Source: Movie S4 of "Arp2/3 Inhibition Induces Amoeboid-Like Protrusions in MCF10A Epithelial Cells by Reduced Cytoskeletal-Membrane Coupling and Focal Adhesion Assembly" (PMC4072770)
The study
The authors block the actin-nucleating Arp2/3 complex in MCF10A human breast epithelial cells, with the drug CK-869 or with siRNA, and test what this does to migration, adhesion and movement of the cell edge. CK-312 is the inactive control compound.

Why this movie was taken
It gives one example of each protrusion category the authors used to score cells. Live phase contrast, with no fluorescent marker; phase-dense material looks dark. Cells are on fibronectin-coated glass. Four panels, labelled in the frames: top left "Stable Lamellipodia" (50 µM CK-312); top right "Unstable Lamellipodia", bottom left "Blebbing" and bottom right "Unstable Pseudopod" (all 50 µM CK-869). The clock (min:sec) is printed in the top left panel and runs from 00:00 to 109:58 over 21 frames, about 5.5 min apart; it presumably applies to all panels, but this is not stated. Scale bar 20 µm.

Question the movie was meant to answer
How does the cell edge change shape and position over time in each panel, and how do the panels differ?

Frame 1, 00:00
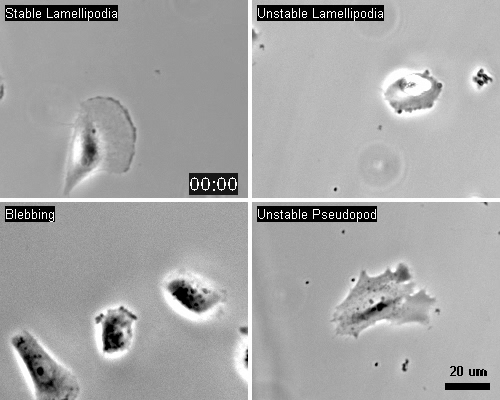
MCF10A cells crawl by pushing out a lamellipodium, a thin sheet in which Arp2/3 nucleates branched actin whose growing ends press on the membrane. Adhesions to fibronectin give the sheet traction, while myosin contraction pulls in the rear and pressurises the cell body. The experiment asks what the edge does when CK-869 blocks Arp2/3. Formin-built actin bundles, contractility and pressure-driven blebbing could still change its shape, and so could leftover branching, because CK-869 does not inhibit Arp2/3 complexes that contain Arp3B (PMC11316031).

The control cell on CK-312 is already polarised: one broad, thin fan with a smooth convex front and a narrow phase-dense rim, ahead of a thicker body and a tapered tail. That is the shape expected when actin assembly is coordinated along the whole front.

The CK-869 cells lack such a fan. The "unstable lamellipodia" cell is small, its bright centre suggesting a thick, poorly spread body, and its thin margin carries dark knobs that could be small ruffles, retracting tips or blebs. The "blebbing" cells are mostly compact, one with knobs along one end. The "pseudopod" cell is well spread, but its edge bows inward between pointed corners, probably adhesions holding against tension, with lobes rather than one front.

Whether any edge is stable cannot be judged from one frame.

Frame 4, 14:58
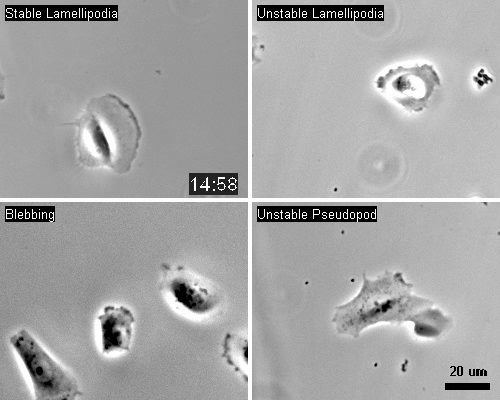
The control cell keeps one front while renewing its rear. Its convex lamellipodium creeps forward by only 2-3 µm, consistent with sustained branched-actin assembly. The tapered tail holds until 04:53 but is gone by 09:57, probably because contraction broke its adhesions. The body is then more compact, and a thin skirt has spread on the former tail side.

The CK-869 cells still protrude but do not sustain one front. In the "unstable lamellipodia" cell, the thin margin shrinks along one flank and spreads along the opposite one, with little net movement. The "pseudopod" cell enlarges one phase-dense lobe until about 09:57, then loses it as a smooth, thick lobe swells from its other arm. Its remaining spread area suggests adhesion persists, so local pressure or linear actin may be driving the lobes.

In the blebbing panel, knobs rearrange on the middle cell and appear at one end of its upper neighbour, while the elongated cell barely changes. The partly visible cell instead pushes out a thin sheet by roughly 5 µm before 09:57, with dark beads along its rim. So beads here can border a spreading margin and are not all blebs. Blebs often turn over within minutes, so individual ones cannot be followed at this sampling.

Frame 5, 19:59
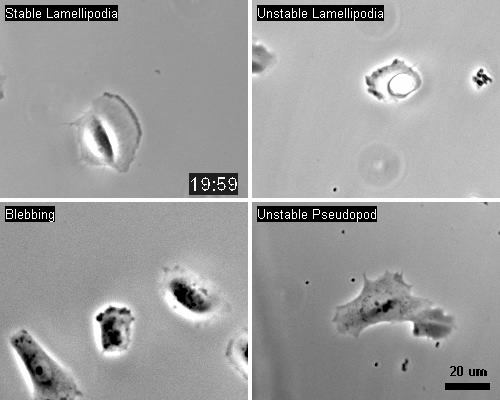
The control cell now holds its front while tidying its rear. The convex lamellipodium stays within about a micron of its earlier position, so assembly is probably balanced by rearward flow. The recently spread skirt draws in between thin threads, probably retraction fibres still attached to fibronectin.

The "unstable lamellipodia" cell under CK-869 swaps margins again: it loses its sheet on one side by roughly 8 µm, extends a knobbed margin about 5 µm on the opposite side, and its body rounds up into a bright dome. The body also shifts about 4 µm toward the new margin, so that margin probably grips well enough to carry it, while contraction empties the abandoned side.

In the pseudopod cell, the thick lobe flattens and divides into two ragged-edged lobes, while the pointed corners elsewhere hold. That edge fits local actin assembly and attachment better than pressure alone.

In the blebbing panel, the middle cell keeps knobs clustered at one end. The partly visible neighbour draws its thin sheet back about 2 µm and the beaded rim smooths out, so those beads came and went with a sheet and need not have been blebs.

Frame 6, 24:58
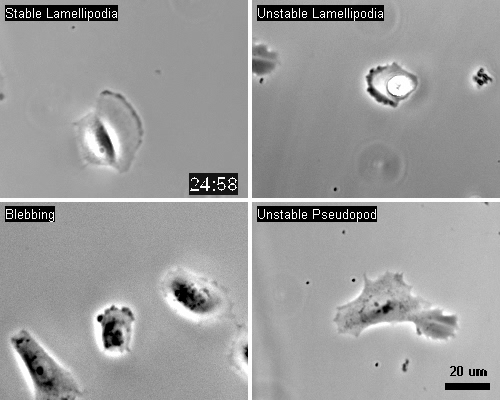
The "unstable lamellipodia" cell under CK-869 is rebuilding its edge without gaining ground. Its separate dark knobs have joined into a nearly continuous, scalloped phase-dense rim that now wraps along the flank it had just lost, while the opposite margin draws in slightly and the body stays domed. A thickened rim like this suggests membrane and actin folding up as ruffles, or merging small blebs, rather than a flat sheet gripping fibronectin.

The pseudopod cell's paired lobes become paler and creep out about 1-2 µm, so they are probably thinning and spreading. The cleft between them and the pointed corners elsewhere persist, which supports local assembly with attachment.

In the blebbing panel, the middle cell keeps its knobs at the same end, one in nearly the same place, so that patch of cortex may be repeatedly weak. Its upper neighbour shows a slightly clearer thin skirt, so these cells may not be purely blebbing.

The control front gains no more than about 1 µm, but it is no longer uniform: one flank has lost its phase-dense rim, so assembly has probably slowed there while the rest of the front keeps going. Its rear threads have mostly disappeared, consistent with detachment.

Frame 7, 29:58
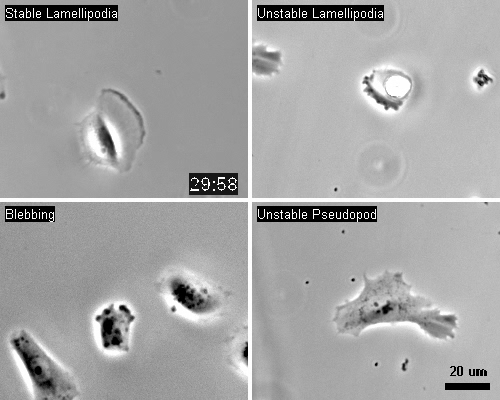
The "unstable lamellipodia" cell under CK-869 is concentrating its protrusion on one flank as the rest of its edge withdraws. The scalloped rim disappears from the upper flank and the pointed corner behind the body rounds off, while the remaining flank broadens into a toothed band of separate short lobes. Separate lobes suggest many small, poorly coordinated assembly sites, though small blebs remain possible. The body stays domed, so spreading still loses to contraction.

The pseudopod cell's lobed arm stops advancing, and its margin becomes narrower and more jagged, probably drawing in between attached tips. A neighbour at the edge of the "unstable lamellipodia" panel has a similar cleft, ragged front that gains 1-2 µm, so lobed fronts are not confined to one category.

In the blebbing panel, the middle cell's knobs now cluster at the two corners of the same end, and its upper neighbour shows a new knob beside its body.

The control front edges out by about 1 µm at most, while its rear skirt draws in and leaves fine threads again, so rear retraction continues.

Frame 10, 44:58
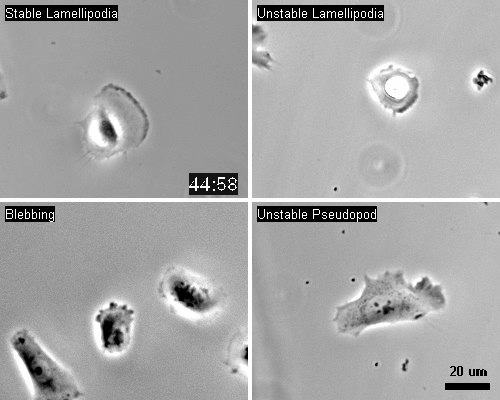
The pseudopod cell under CK-869 replaces one protrusion with another. A small lobe buds from the shoulder of its lobed arm by 35:00 and grows into a ragged, phase-dense fan as the old arm tapers. By 44:58 the arm has withdrawn about 15 µm, leaving a thin thread, probably a retraction fibre. The two may compete for actin or membrane, or the arm's adhesions may simply have failed. The corners on the far side still hold.

The "unstable lamellipodia" cell breaks its toothed band into rounded knobs by 35:00, then shifts activity around the dome. A thin skirt now nearly encircles it, with a dark rim on the formerly bare flank, so protrusion has lost its fixed direction. The cleft, ragged front of the neighbour at the edge of this panel draws back about 4 µm by 44:58, so it was short-lived too.

The control cell is turning. It releases the trailing corner of its rimless flank between 35:00 and 39:59, and its body shortens and moves about 5 µm toward the part of the front that is still advancing, which gains 2-3 µm. Dropping an idle flank lets a cell steer without giving up its front.

In the blebbing panel, the middle cell keeps its knobbed end. Its upper neighbour loses the knob and briefly shows a dark-rimmed skirt, supporting mixed edge behaviour.

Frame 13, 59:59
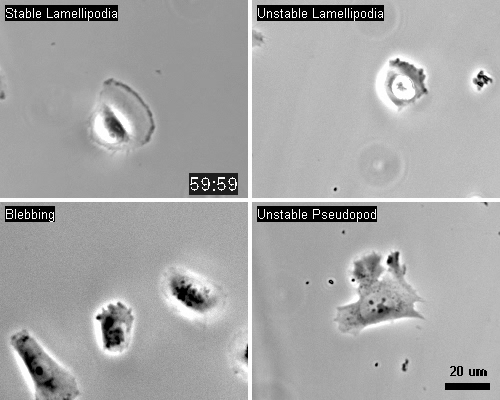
The pseudopod cell under CK-869 keeps relocating protrusion without settling on a front. A lobe buds from its upper crest by 49:59 and becomes a dark, stalked fan by 55:01 as the side fan thins. By 59:59 that lobe has narrowed, and a broad ragged fan has pushed out roughly 10 µm from the opposite shoulder within about 5 min. The former side arm has drawn back about 9 µm into a concave edge between pointed tips. Assembly at each site is apparently brief, and tension probably clears failed lobes. Residual Arp2/3 activity may supply the actin. Formins may too, but in a companion movie cells given CK-869 plus the formin inhibitor SMIFH2 still push out ragged margins, so formins cannot be assumed.

The "unstable lamellipodia" cell clears its skirt from one flank and gathers a toothed band opposite. Its body follows by about 3 µm, so its protrusion can produce some displacement.

The control cell advances its continuous rim by 2-3 µm while its body catches up and its rear draws in, narrowing the cell into a crescent, as expected of coordinated crawling.

In the blebbing panel, the middle cell's knobs rearrange at the same end, without visible displacement.

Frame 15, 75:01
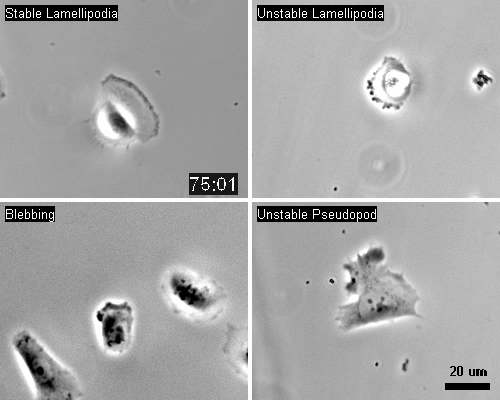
The "unstable lamellipodia" cell under CK-869 reverses its protrusive side and so gives back the ground it had gained. By 70:01 its toothed band has paled and drawn back by roughly 4 µm along part of its length, while a knobbed skirt spreads along the bare opposite flank. By 75:01 the old margin has withdrawn about 7 µm in all, the new skirt ends in separate dark beads, and the domed body has moved back about 3 µm. The new margin thus grows before the old one has fully gone. The cell can pull itself toward a new margin, but without persistent polarity its steps cancel. The beads could be small ruffles, retracting tips or blebs.

The pseudopod cell resorbs its stalked lobe almost completely by 70:01. Its broad fan then splits within about 5 min into a thick, rounded tip and small side lobes, probably as its sheet collapses between attached points.

In the blebbing panel, the middle cell's knobs give way to a dark, shallowly scalloped rim with one corner knob, while the partly visible neighbour spreads a thin, ragged sheet, further evidence of mixed edge behaviour.

The control's front and body both advance about 2 µm, leaving fine threads behind.

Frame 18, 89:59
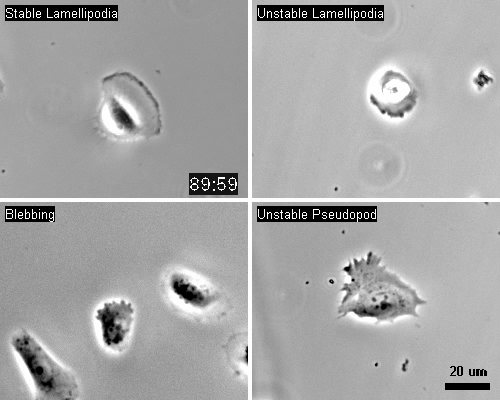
The "unstable lamellipodia" cell under CK-869 rotates its protrusive zone around its perimeter rather than simply reversing it. Its separate beads begin joining by 80:03 into a scalloped, phase-dense band, which then broadens around the adjoining flank as the opposite skirt withdraws about 6 µm. The body follows by roughly 3 µm, so this margin again transmits some traction, but its direction keeps changing.

The pseudopod cell collapses its thick tip into a narrow, dark spike by 80:03, then shortens it into a comb of small points, probably actin bundles or attached tips left as membrane draws in between them. The long, taut far-side edge, stable until now, loses one corner and becomes scalloped between several new points, suggesting that tension is being shared among more adhesions.

In the blebbing panel, the middle cell's knobs return at the same end by 80:03, become less distinct, then form a toothed crown. Such regular teeth could be small ruffles as well as blebs.

The control's front gains about 3 µm along its advancing arc but only about 1 µm on its flanks. Its body moves nearly 3 µm and its rear draws in by as much, so front, body and rear travel together while polarity is preserved.

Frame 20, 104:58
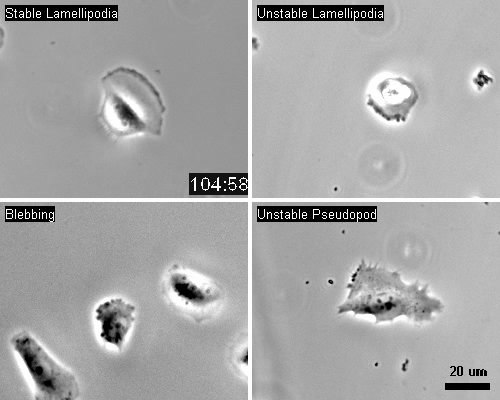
The pseudopod cell under CK-869 moves its protrusion to the opposite end, turning a tensed, pointed corner into a new lobe. The corner thickens by 100:01, then broadens into a ragged, spiked lobe, reaching about 8 µm beyond its start by 104:58. Its old comb meanwhile draws in and thins to fine threads, probably retraction fibres. A corner that had been pulled taut can thus become a protrusion site, perhaps because bundled actin or adhesions are already there, though neither is marked in this movie.

The "unstable lamellipodia" cell breaks its band into beads by 100:01, then keeps them mainly on one flank, with little body displacement.

The control cell's front gains 2-3 µm and its body follows. By 100:01 one flank has nevertheless lost its dark rim and straightened toward a pinned corner, so even this stable front can stall locally without losing polarity.

In the blebbing panel, the middle cell keeps its knobbed crown while its opposite end tapers, suggesting retraction there. The upper neighbour regains small knobs, and the partly visible cell withdraws its thin sheet.

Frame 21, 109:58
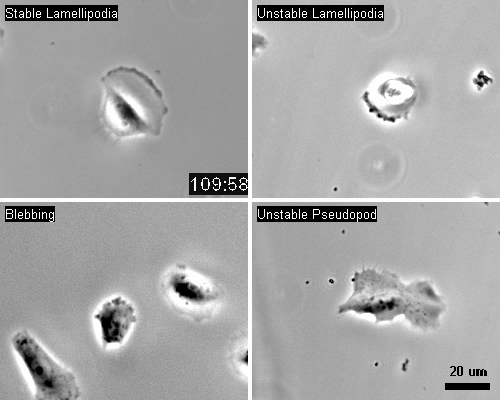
The pseudopod cell under CK-869 turns its new spiked lobe into a broad sheet. Membrane fills in between the spikes and one side spreads about 4 µm, while the tip gains only about 1 µm. In Arp3-depleted fibroblasts, filopodia extend first and cytoplasm then advances between them (PMC7882613). This lobe shows the same order, so a broad sheet alone does not prove residual Arp2/3 activity, although that or pressure may help fill it. A dark patch near its margin is probably a local thickening or ruffle. Meanwhile the old crest withdraws about 4 µm and its beaded flank becomes a smooth, taut arc, so one end again grows as another retracts.

The "unstable lamellipodia" cell extends its beaded margin 1-2 µm on one flank and loses it on the next, with its body nearly still.

In the blebbing panel, the middle cell's tapered end shortens into a blunt edge, supporting retraction there, while knobs persist opposite.

The control's dark rim fades along more of its stalled flank, but its front remains single and continuous. Over 110 minutes, the clearest contrast is persistence of a broad front: the "unstable lamellipodia" and pseudopod cells keep changing where they protrude. The middle blebbing cell is different, because it keeps one active end but builds only small knobs and teeth there.

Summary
Crawling needs actin assembly, adhesion and contraction to be coordinated at one front. The CK-312 cell does this. Its tail is gone by 09:57, and one thin lamellipodium with a phase-dense rim persists to 109:58. The front gains about 14-17 µm and the body about 24 µm, and the rear withdraws leaving threads that are probably retraction fibres. The cell also turns by roughly 40°: one flank loses its rim by 24:58 and its corner is released by 39:59. Another part of the rim fades from about 100:01, and polarity is kept throughout.

The CK-869 cells still protrude but organise it differently. The "unstable lamellipodia" cell rounds into a dome by 19:59 and shifts a scalloped or beaded margin around its perimeter. Its body follows in steps of 3-4 µm that partly cancel. The pseudopod cell stays spread. It loses one arm by 44:58, replaces its fan by 59:59, and grows a new lobe from a pinned corner by 104:58. The middle blebbing cell rearranges knobs mainly at one end.

Phase contrast cannot separate residual Arp2/3, formin-built actin and pressure. In a companion movie, cells given CK-869 with SMIFH2 or with blebbistatin still push out ragged margins, so neither formins nor myosin seems strictly required. SMIFH2 is not a clean test, because it also inhibits myosins (PMC8121067). Residual Arp2/3 remains possible, because CK-869 spares Arp3B complexes (PMC11316031).

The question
The movie answers this partly. The control edge remains one continuous front that slowly advances and turns (00:00, 44:58, 109:58). The "unstable lamellipodia" edge spreads and withdraws on changing flanks (24:58, 44:58, 89:59). The pseudopod edge makes large, ragged lobes that move between sites (24:58, 44:58, 89:59, 109:58). The middle blebbing cell keeps small, rearranging knobs at one end with little spreading (all five frames). The difference in persistence is clear, and it fits Arp3-depleted fibroblasts, which lose directionality more than speed (PMC7882613). True blebbing is not clear, because sampling every 5-10 min misses individual bleb cycles and some neighbours spread thin sheets, one with a beaded rim. These are selected examples, so they cannot show how often each behaviour occurs or prove that Arp2/3 loss causes it. In another movie of the study, a rounded CK-312 cell also moves its skirt from side to side, so the categories probably overlap.

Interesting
The middle blebbing cell shifts about 4 µm toward its knobbed end by 109:58, while its elongated neighbour moves less than 1 µm. This may be slow polarised crawling, although single intervals looked still. I am fairly sure of the shift, less of its cause. Imaging every few seconds with membrane and actin markers, with and without blebbistatin, would test whether blebs drive it.

The pseudopod cell turns a pinned corner into a lobe between 89:59 and 109:58 while its opposite end shrinks. Adhesions might seed protrusion, or the ends might compete for membrane and actin. The sequence is clear, but either link is a guess. Paxillin and actin imaging, plus laser release of one end, could distinguish them.

The pseudopod cell's nucleus drifts only about 4 µm overall, against about 24 µm for the control body. It is not fixed: it leans 2-3 µm toward the arm, fan or lobe that is growing, then back again. Extension is therefore weakly coupled to body transport, and successive pulls cancel as protrusion changes side. I am fairly sure of the observation. Traction-force and nuclear tracking, compared with CK-312 and Arp2/3 siRNA cells, would test whether opposing forces cancel.

